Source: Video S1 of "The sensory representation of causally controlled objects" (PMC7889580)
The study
Head-fixed mice, free to run on a wheel, are trained on a brain machine interface. Calcium signals from two small cortical regions, read in real time, set the position of a visual cursor. Raising activity in region 1 relative to region 2 moves the cursor toward a target; holding it there for 0.3 s is a hit, and soya milk reward follows 1 s later.

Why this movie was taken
To view the dorsal cortex around hits. The mice express GCaMP6s in CaMKII+ pyramidal neurons, imaged wide-field through the intact skull at 40 Hz. The movie is an average aligned to hits, apparently from one animal; the number of hits is not given. Colour shows dF/F from 0 (purple) to 1% (dark red); uniform purple surrounds the imaged area. Blue box: control region 1. Green box: control region 2. The printed clock gives seconds from the hit (0), from -2.525 to 4.975. No scale bar.

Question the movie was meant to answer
How is activity distributed across the dorsal cortex, and in the two control regions, before, at and after a hit?

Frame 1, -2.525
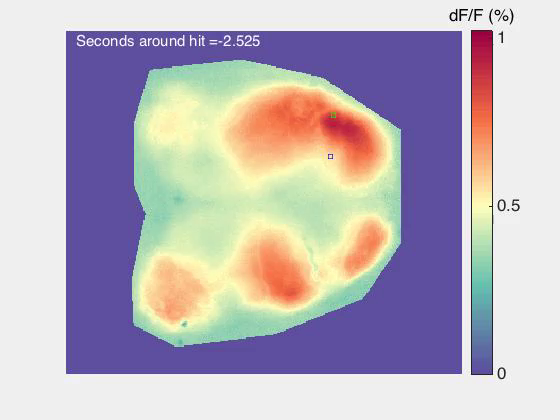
The system is the dorsal cortex of a mouse controlling a cursor with its own activity. Spikes in CaMKII+ pyramidal neurons admit calcium, which brightens GCaMP6s; each pixel pools many cell bodies and much neuropil, and the sensor's slow decay blurs activity over hundreds of milliseconds. The midline runs between the two hemispheres, with frontal cortex probably opposite the notched, posterior edge. Both control regions lie in one hemisphere, probably in motor cortex. Raising region 1 relative to region 2 moves the cursor, which the mouse sees, closing a loop from frontal output to visual input. The movie asks how this network is organised around success.

About 2.5 s before the hit, the cortex is already active and far from uniform. Frontal and central, probably sensorimotor, areas are high (about 0.7 to 0.95%), while cortex along the midline stays near 0.4%. Region 2 borders the most active frontal patch, whereas region 1 sits on its flank near 0.55%, so the balance is opposite to what a hit needs, though the decoder may scale each region differently. The hemispheres also differ: a posterolateral, probably visual, area is more active opposite the control regions. Running or other movement could contribute to this broad pattern; the average cannot say.

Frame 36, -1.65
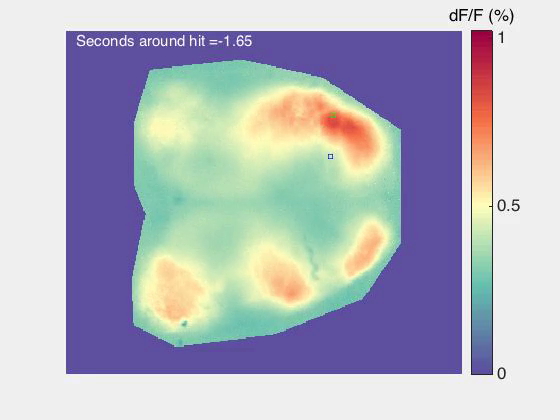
The dorsal cortex is quietening in both hemispheres, most strongly in its sensorimotor areas. The decline is slight until about -2.1 s, then quickens. Central sensorimotor cortex loses most, its active zone shrinking as dF/F drops from about 0.7 to 0.55-0.6%, and medial frontal cortex on both sides of the midline sinks to about 0.3%. The posterolateral, probably visual, areas barely change, which argues against a uniform loss of signal.

Such a bilateral, sensorimotor-weighted fall probably means less pyramidal firing as a shared drive weakens, perhaps because the mice slow their running or become less aroused. GCaMP6s decay smooths the drop, and blood-volume changes could contribute. Visual cortex may be sustained by the cursor, but that is a guess.

Both control regions fall with their surroundings: region 1 from about 0.55 to 0.41%, region 2 only from about 0.80 to 0.72%. Region 1 loses more, so their raw difference widens slightly, from about 0.25 to 0.30%, and the balance for the moment moves away from a hit.

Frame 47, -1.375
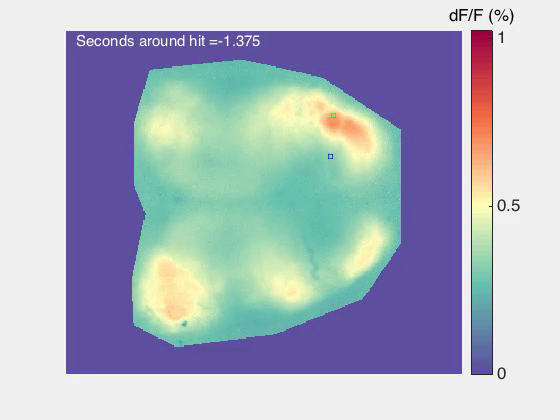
The sensorimotor cortex keeps quietening, faster than before, while the probably visual cortex largely holds its activity. In both hemispheres, central and lateral frontal areas drop smoothly from about 0.6-0.65% to near 0.5% in under 0.3 s, and medial frontal cortex sinks slightly further. The posterolateral area opposite the control regions slips only to about 0.55-0.6%, so it now exceeds every area except the frontal patch beside region 2.

The bilateral timing again favours withdrawal of a shared drive to pyramidal neurons, with slowing or stopping of running still a candidate. Because GCaMP6s signals outlast spikes, firing probably fell earlier and more sharply than the signal.

Region 2 falls to about 0.65% and region 1 to about 0.33%. Their raw gap starts to narrow slightly, but only because region 2 has more to lose: both shrink by roughly the same fraction. This looks like common scaling rather than selective recruitment of region 1.

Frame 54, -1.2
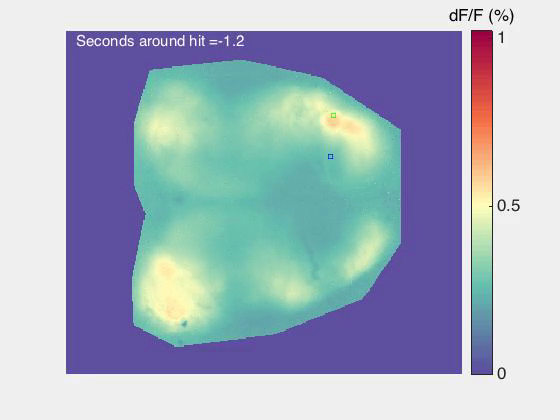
In absolute terms the frontal patch beside region 2 is now losing most activity, so the cortex is becoming more even as well as quieter. Its level falls steadily from about 0.64 to 0.53% in 0.175 s, a loss of roughly 17%. Central sensorimotor cortex loses a similar or slightly larger fraction, about 20% in both hemispheres, so the motor areas are scaling down together rather than one patch failing alone. GCaMP6s in other work decays over about a second, so the sensor may be limiting this slope, and pyramidal firing there could already be well down.

Medial frontal cortex sinks to about 0.21% on both sides of the midline, and its quiet zone widens toward region 1. The probably visual area opposite the control regions slips only to about 0.5%, nearly matching the frontal peak; its slower loss still fits input that outlasts the falling motor drive.

Region 2 drops to about 0.49% and region 1 to about 0.27%, so their raw gap narrows more clearly, from about 0.27 to 0.23%. This shifts the balance toward the target, but by quietening region 2 more, not by raising region 1. Proportional scaling of both still explains it.

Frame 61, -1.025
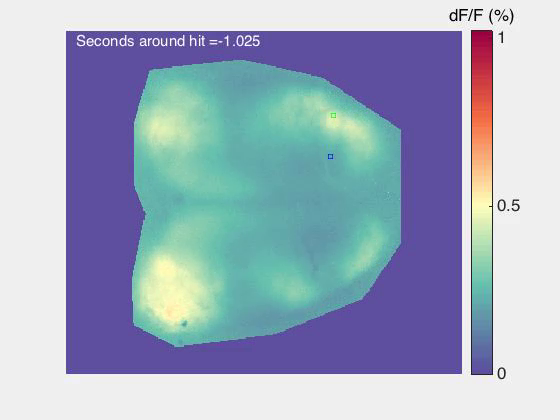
The cortex's centre of activity has now passed from frontal motor areas to the probably visual cortex, because frontal firing keeps waning while visual activity is better sustained. The patch beside region 2 falls steadily from about 0.53 to 0.4%, its mirror area in the other hemisphere to about 0.32%, and central sensorimotor cortex fades on both sides to about 0.25%. The posterolateral area opposite the control regions stays near 0.5% and is now the most active part of the cortex.

A strip of posterior cortex flanking the midline, probably retrosplenial and medial visual cortex, also resists, near 0.28%, and stands out as its surroundings dim. Its decline ends at about -1.1 s while frontal areas still fall. Retrosplenial cortex receives input from visual cortex in other work (PMC7438634), so shared visual input could sustain both, but a slower decline would look similar.

The quiet medial frontal zone has spread to region 1, at about 0.21%, while region 2 reaches about 0.38%. The raw gap narrows to about 0.17%, with each losing a little over a fifth, so common scaling still suffices.

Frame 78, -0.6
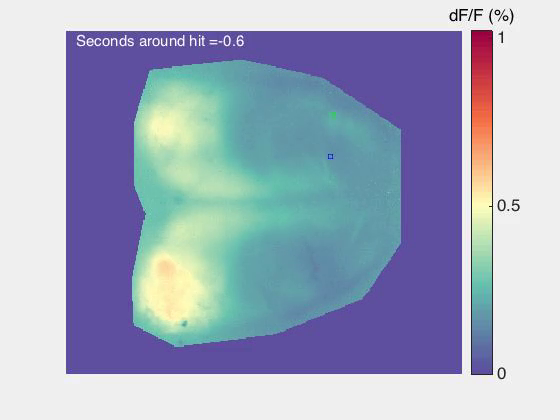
The cortex is now actively recruiting its posterior and midline networks while motor cortex falls almost silent relative to its earlier level. The strips flanking the midline, probably retrosplenial and medial visual cortex, climb from about 0.28 to 0.37% in both hemispheres, and from about -0.75 s weaker activity extends forward along them toward medial frontal cortex. The posterolateral visual areas also rise, to about 0.45% on the control side and 0.5% opposite. Slow GCaMP6s decay cannot produce a rise, so the earlier slower-decline alternative no longer suffices here. Pyramidal firing has probably increased, perhaps driven by the cursor nearing its target or by attention to it.

The motor silence fits a pause in running. In a companion recording of one session, apparently from the same mouse, wheel movement was present in only about 13-22% of time bins from roughly 0.8 s before the hit until the hit, against 43% over the session. Running there is plotted about 2.2 s behind cortical activity, so this timing assumes that the traces are realigned.

Region 2 drops from about 0.38 to 0.19%, while region 1 slips only from about 0.21 to 0.17%, so they are now almost equal. Simple proportional scaling fails, though both could be settling to a common floor. The balance moves toward a hit mainly through region 2 quietening.

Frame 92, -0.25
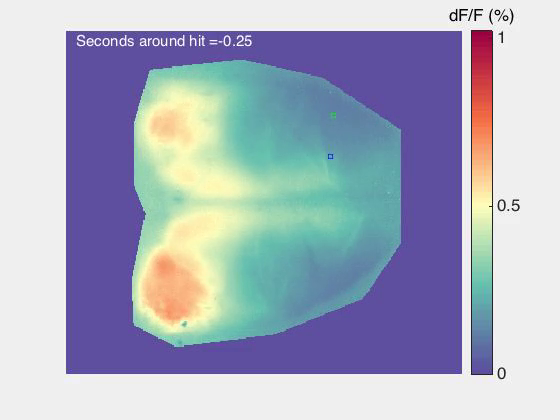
The cortex now reaches the configuration that wins: medial frontal activity rises while lateral frontal cortex keeps quietening, so the control balance tips toward region 1. The strips along the midline strengthen and extend forward to about 0.35% beside region 1, which stops falling and edges up to about 0.2%. Region 2 sinks to roughly 0.14%. These opposite trends rule out simple scaling or a shared floor. Region 2's fall still supplies most of the shift, but region 1 is no longer just losing less.

The visual areas climb to about 0.6% on the control side and 0.65-0.7% opposite, and retrosplenial and medial visual cortex to about 0.5-0.55%, faster after about -0.4 s. A hit needs a 0.3 s hold, so the cursor should now be at the target. Because the rise began earlier, its approach, or expectation of success, probably contributes. Central sensorimotor cortex also starts recovering in both hemispheres, to about 0.25%, so renewed movement or arousal remains possible.

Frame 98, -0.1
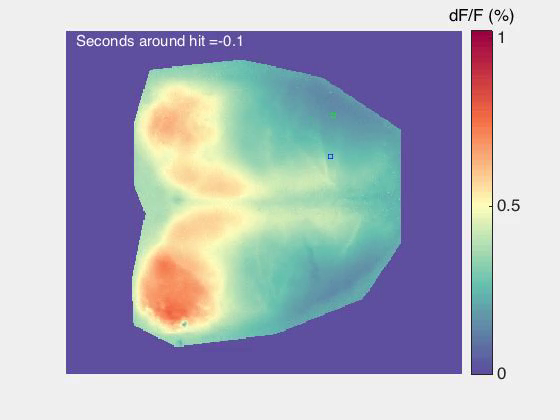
The cortex is now within the 0.3 s hold, and medial frontal recruitment takes over from lateral quietening in keeping the balance at the target. Region 1 climbs steadily from about 0.2 to 0.3% as activity spreads along the midline strips, now about 0.4%, into surrounding frontal cortex. Region 2 stops falling and stays near 0.15%, so the gap widens through region 1's gain. The opposite hemisphere's medial frontal cortex rises too, so the drive is probably a bilateral network input rather than one confined to region 1.

Posterior areas also gain in both hemispheres: visual cortex reaches about 0.6% on the control side and 0.7% opposite, while retrosplenial and medial visual cortex reach about 0.55% and stand out as a distinct focus. The cursor at its target probably drives part of this, perhaps amplified by attention or expected reward. Central sensorimotor cortex rises more modestly, to about 0.3%, so movement or arousal could still add a shared component.

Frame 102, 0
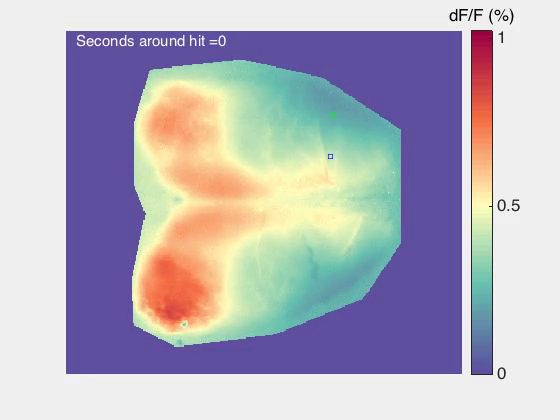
The cortex meets the hit criterion as a bilateral medial network surges, carrying region 1 up and away from region 2. The midline strips accelerate from about 0.4 to 0.5% in 0.1 s, and region 1, on their flank, climbs from about 0.3 to 0.41%. Region 2 edges up only from about 0.15 to 0.2%, so the balance widens through region 1. The medial frontal cortex of the other hemisphere rises alongside, so the mouse probably engages a broad medial frontal network in which region 1 takes part. Aligning to hits also favours rising region 1 activity here by construction, but cannot by itself explain the wider pattern.

Retrosplenial and medial visual cortex reach about 0.63%, and the visual area opposite the control regions about 0.75-0.8%. Because milk comes 1 s later, this surge cannot be a response to reward; target viewing or expectation is more likely. Central sensorimotor cortex also gains, to about 0.35-0.4%, so arousal or preparation to move may be added. Running itself is a weaker candidate: in the companion session it was at its lowest around the hit, once its traces are realigned with cortical activity.

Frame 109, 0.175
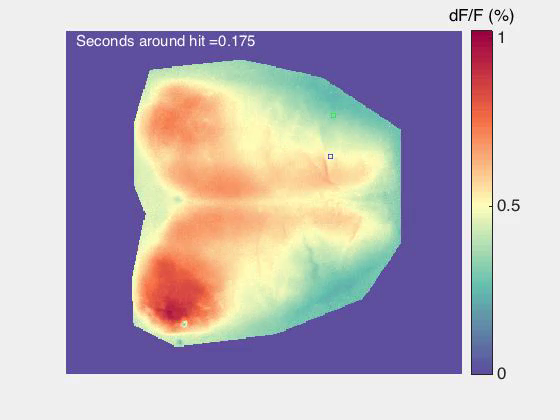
The cortex is moving from a medial surge at the hit to broader activation that now includes sensorimotor areas, while the retrosplenial focus holds near 0.65%. Central sensorimotor cortex climbs at a steady pace, from about 0.35 to nearly 0.5% in both hemispheres. Medial frontal cortex climbs to about 0.55-0.6%, nearing the retrosplenial focus. The visual area opposite the control regions reaches 0.8-0.9%, while its partner gains little.

Region 1 rises to about 0.51% and region 2 to about 0.31%. Their gap peaks just after the hit, near 0.22% at about 0.025 s, then stops widening: each region now gains about 0.1%, which for region 2 is the larger fraction. The selective shift has therefore ended, and a drive common to both regions has taken over. Aligning to hits does not require a rise beyond 0, though GCaMP6s lag could carry some pre-hit firing into this interval. Milk is still 0.8 s away, so anticipation, arousal or starting to move or lick are likelier causes than reward. The central gain favours a movement component, but behaviour is not shown.

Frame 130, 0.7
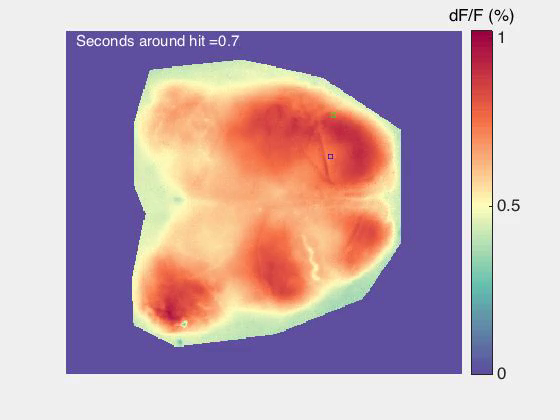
The cortex swaps its hit configuration for a motor one: sensorimotor and frontal areas activate strongly in both hemispheres while the posterior network that led into the hit recedes. Activity first broadens fairly evenly until about 0.425 s, then concentrates in distinct foci. Central sensorimotor cortex climbs from about 0.5 to 0.8-0.85%, and the frontal patch beside the control regions to nearly 0.9%. Retrosplenial and medial visual cortex turn down after about 0.45 s, to just below 0.6%, and the visual area opposite the control regions peaks at about 0.5 s before slipping, so a global arousal signal cannot explain everything.

Region 2 surges from about 0.31 to 0.77% as region 1 rises from 0.51 to 0.76%, so the hit-making gap disappears. With the criterion already met, nothing requires the mice to keep the regions apart.

Milk is still 0.3 s away, so this is not a response to reward. Resumed running is the best candidate: the foci resemble the pattern 2.5 s before the hit, and in the companion session running returned at about 0.5 s, once its traces are realigned, when licks were still rare. Preparation to lick may add to it, since delayed-licking tasks engage tongue, jaw and anterolateral motor cortex before the lick (PMC8285666).

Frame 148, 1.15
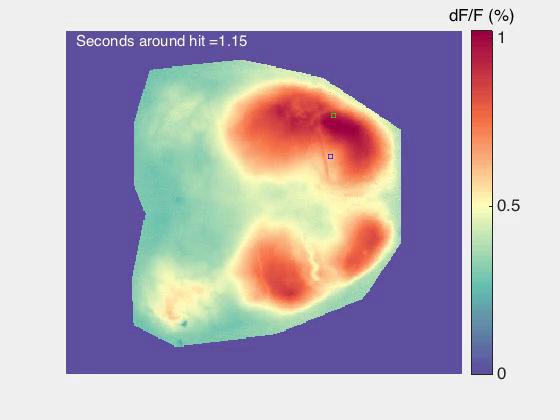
The cortex has divided sharply: its posterior and midline networks shut down while sensorimotor and lateral frontal areas stay highly active. Retrosplenial and medial visual cortex fall from just under 0.6% to about 0.3%, and the visual area opposite the control regions from about 0.9 to 0.5-0.55%. The drop is steepest until about 0.925 s, perhaps because target viewing or expectation ends. It seems fast for GCaMP6s decay alone, so rising blood volume absorbing light after the earlier surge may deepen it.

Central sensorimotor cortex holds near 0.8% in both hemispheres, and the frontal patch beside region 2 climbs to nearly 1% by about 0.9 s, so sustained running or licking remains likely.

Region 2 rises to about 0.85-0.9%, while region 1 slips to about 0.6-0.65% as medial frontal cortex falls to about 0.4%. The hit-making balance is thus reversed. Milk arrives at 1 s, but no area visibly changes course then, so this reorganisation is not a reward response.

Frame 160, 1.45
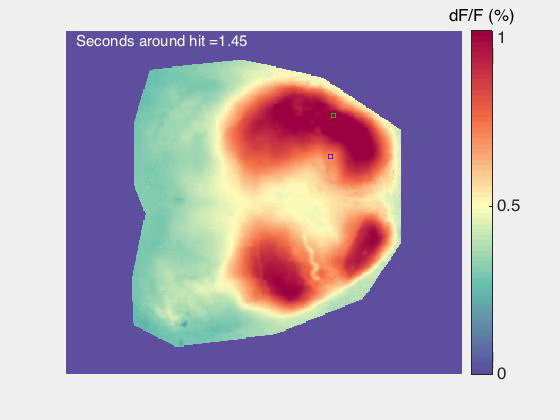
The cortex launches a second motor surge, and its timing makes milk delivery or drinking a likely trigger for the first time. Central sensorimotor cortex holds or slips slightly until about 1.25 s, then turns upward in both hemispheres, fastest after 1.3 s, reaching roughly 0.93-1%. The frontal patch beside region 2 and its mirror area strengthen too, the former beyond the 1% display limit, which hides its true peak. The turn follows scheduled milk by about 0.3 s. In the companion session licking began at about 1-1.4 s once its traces are realigned, and in another animal of the study sensorimotor cortex also began to rise near 1.3 s, so licking, oral sensation or reward detection are likely drives; running could contribute.

Visual cortex opposite the control regions keeps falling, to about 0.37%, then levels off. Medial frontal cortex climbs from about 0.45 to 0.53% on the control side, and the front part of the retrosplenial strip rebounds just as much, from about 0.33 to 0.43%, while its posterior part barely recovers. The surge therefore spreads over sensorimotor, frontal and midline cortex but spares visual cortex, unlike the network that led into the hit.

Region 2 reaches the display limit; region 1, after dipping to about 0.65%, regains about 0.73%. The reversed balance persists, with the motor drive still favouring lateral cortex.

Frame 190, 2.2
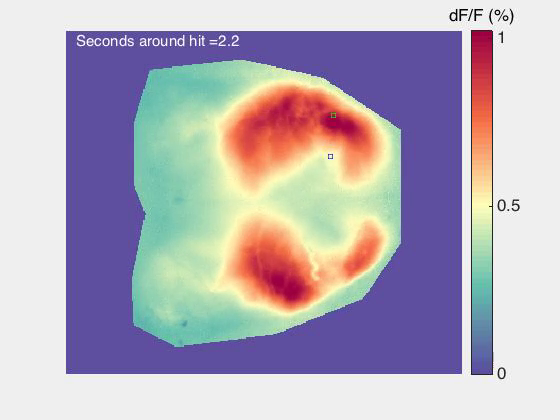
The motor surge crests about 0.6-0.7 s after scheduled milk delivery, then subsides, shrinking toward lateral cortex. Until about 1.65 s it still spreads: central sensorimotor cortex passes the 1% limit over wide areas of both hemispheres, medial frontal cortex reaches nearly 0.6% and the front part of the retrosplenial strip about 0.5%. Decline follows, clearest after 1.8 s. Medial frontal cortex falls by nearly a third, to about 0.4%, while strong activity persists beside region 2 and in lateral sensorimotor cortex opposite. Drinking could sustain this lateral core through orofacial areas as a broader reward or movement drive fades, but that is a guess.

GCaMP6s lag means firing probably peaked before 1.7 s. Vessel-like texture emerging in the declining areas suggests that blood absorption also contributes.

Region 1 rises briefly, then drops to about 0.49%, whereas region 2 stays near 0.9%, so the reversed balance widens to about 0.4%. The visual areas stay low, near 0.3-0.37%, even while the midline joins the surge, so the pre-hit pattern has not returned.

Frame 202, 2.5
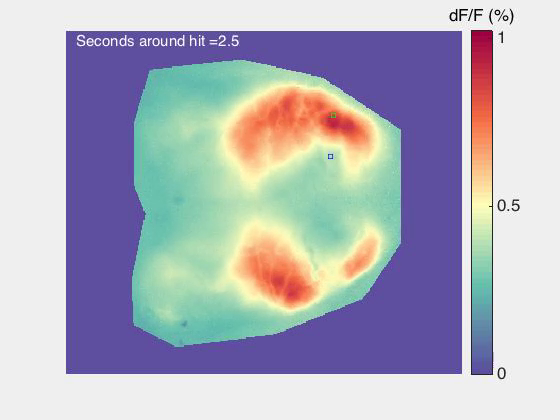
The sensorimotor cortex is losing its post-reward drive in both hemispheres, and what remains contracts onto a few lateral foci. Central sensorimotor cortex on the control side falls smoothly from about 0.85 to 0.7%, its counterpart's lateral peak from about 0.97 to 0.83%, and the opposite frontal strip from about 0.8 to 0.65%. A loss of about 15% in 0.3 s is within what GCaMP6s decay allows, so firing may already be much lower. Fading licking or slowing running could explain it, and vessel-like lines suggest blood absorption still contributes.

The quiet medial frontal zone deepens to about 0.3% and widens toward region 1, and the retrosplenial strip slips from about 0.39 to 0.34%. Visual areas change little, at about 0.3-0.35%. The decline before the hit resembled this one, but visual cortex was then much more active. That fits a cursor-related input now missing: in the companion session the cursor was absent from every sampled moment after a hit.

Region 1 drops to about 0.39% and region 2 to about 0.79%. Region 1 loses the larger fraction, so the balance remains firmly against a hit.

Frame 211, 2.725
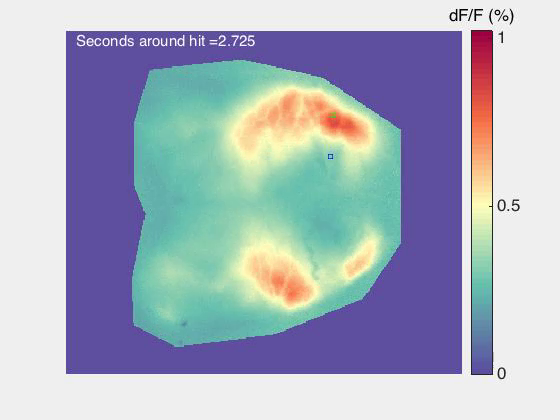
The cortex keeps winding down after reward, and the decline now reaches visual as well as motor areas, suggesting that a brain-wide influence such as falling arousal adds to the fading movement or drinking drive. Central sensorimotor cortex slides steadily from about 0.7 to 0.56% on the control side, and the opposite lateral peak from about 0.83 to 0.68%. Retrosplenial cortex continues down to about 0.29%, and the visual areas, nearly stable before, slip to about 0.27-0.3%. Delayed blood absorption could also produce this broad dimming.

The frontal patch beside region 2 loses proportionally less, from about 0.86 to 0.76%, and becomes the clear maximum. Its neurons may still receive residual orofacial or licking drive, though licking is not shown. Medial frontal cortex sinks to about 0.25%, lowest in the hemisphere opposite the controls.

Region 2 falls to about 0.7% and region 1 to about 0.31%. Their raw gap stays near 0.4%, so this quietening alone is not yet restoring the hit balance.

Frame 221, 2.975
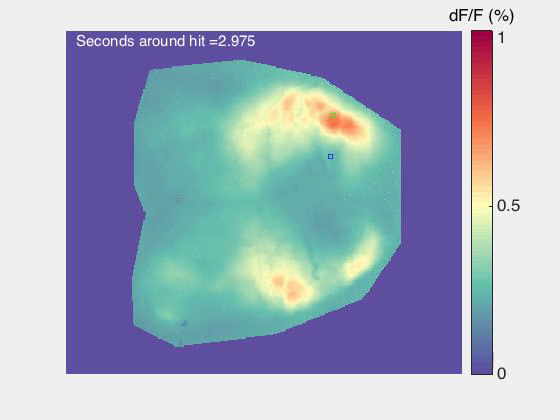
The cortex keeps winding down at a steady pace, and the losses are now similar in absolute size in very different areas, which fits a shared component being withdrawn on top of a stronger sensorimotor decline. Medial frontal cortex, region 1 and region 2 each lose roughly 0.05-0.07%, while central sensorimotor cortex loses more, falling from about 0.56 to 0.45% on the control side. Falling arousal or delayed blood absorption could supply the shared part, and less licking or running the rest.

The opposite lateral sensorimotor area shrinks to two small foci near 0.55-0.6%, and the patch beside region 2 fades to about 0.67% but remains the maximum, so any residual orofacial drive is probably concentrated there. Visual cortex opposite the controls slips only to about 0.27-0.3%, standing out slightly as its surroundings dim, but it does not rise as it did before the hit.

Region 2 reaches about 0.63% and region 1 about 0.25%, leaving their gap almost unchanged and still against a hit.

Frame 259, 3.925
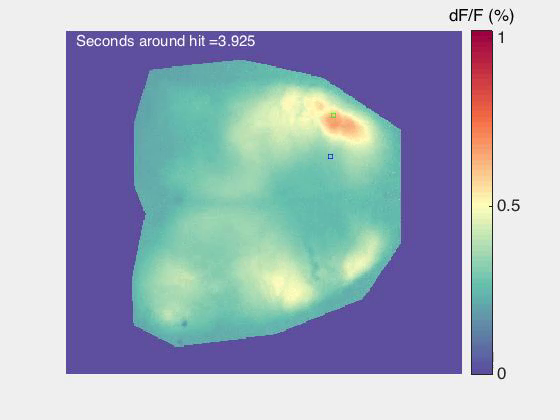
The cortex stops winding down and re-engages, with its posterior networks turning slightly before its motor areas. Dimming continues everywhere until about 3.3 s. The visual area opposite the controls begins to climb at about 3.45 s, retrosplenial and medial frontal cortex at about 3.65-3.75 s, and sensorimotor and lateral frontal cortex last, at about 3.73-3.83 s. The rise then spreads across both hemispheres: the midline strips reach about 0.3-0.33%, and the visual area opposite the controls about 0.36%, with a peak near 0.4%. The opposite lateral sensorimotor peak, down to about 0.43%, regains 0.48%.

The posterior lead resembles the pre-hit sequence, but the cursor is an unlikely cause: in the companion session it was blank throughout the seconds after a hit, and the next trial never began sooner than about 11 s. Attention, arousal or the first sign of movement could drive these pyramidal neurons instead. Vessel-like lines also fade as the signal recovers, so easing blood absorption probably contributes, though it would not readily explain the order.

Medial frontal cortex recovers to about 0.26% and region 1, after dipping near 0.22%, to about 0.31%. Region 2 settles near 0.58%. The gap narrows, from about 0.38 to 0.27%, but the balance remains against a hit.

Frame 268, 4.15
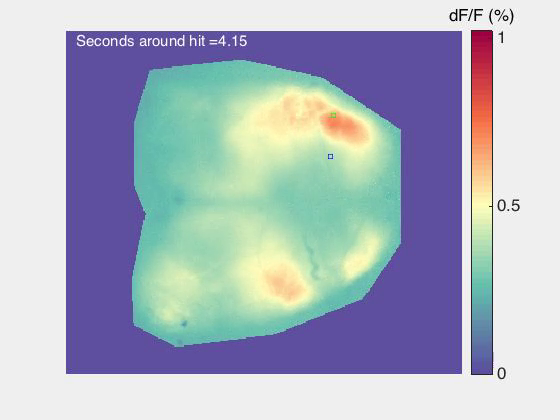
The sensorimotor cortex takes over the recovery in both hemispheres, climbing faster than at any other point of its late rise, so a movement-related drive now looks more likely than a replay of the pre-hit sequence. Central sensorimotor cortex rises by about a fifth, from about 0.43 to 0.5%, the lateral peak opposite the control regions from 0.48 to 0.56%, and the patch beside region 2 reaches about 0.65%. Visual cortex opposite the controls also gains, but less, from about 0.36 to 0.4%, and the midline strips reach about 0.34%. The earlier posterior lead therefore did not grow into the strong visual and retrosplenial surge that preceded the hit.

Pyramidal neurons may be responding to resumed running, with arousal adding the weaker rise elsewhere, but behaviour is not shown. The vessel in opposite frontal cortex looks sharper only because the tissue around it brightens; its contrast relative to that tissue hardly changes, so it gives no separate evidence about blood absorption.

Region 1 rises to about 0.38% and region 2 to about 0.61%. Region 1 gains more, so their gap narrows slightly, to about 0.24%, but remains against a hit.

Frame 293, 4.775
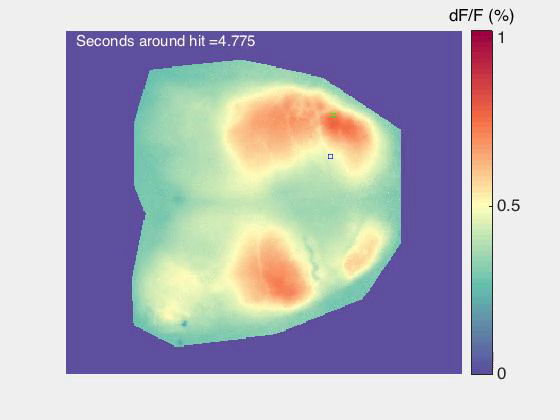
The sensorimotor cortex keeps recovering in both hemispheres, more slowly than around 4.0-4.1 s, and its active zones spread from lateral foci into central areas, making resumed running more likely than drinking. Central sensorimotor cortex expands backward and toward the midline, from about 0.5 to 0.63% on the control side and 0.53 to 0.67% opposite. The frontal patch beside region 2 gains less, reaching about 0.72%. In other work, limb areas lie medial to orofacial ones, so this spread suits locomotion. Behaviour is not shown, but in the companion session mice were moving in more than four-fifths of time bins at this delay, once the traces are realigned, with licks in about a third.

Visual cortex opposite the controls (about 0.45%) and medial frontal cortex (about 0.37%) rise more weakly, perhaps through arousal. The cortex now resembles its state 2.5 s before the hit, with motor areas dominating.

Region 1 reaches about 0.46% and region 2 about 0.66%. Their gap narrows only slightly, to about 0.2%, and stays against a hit.

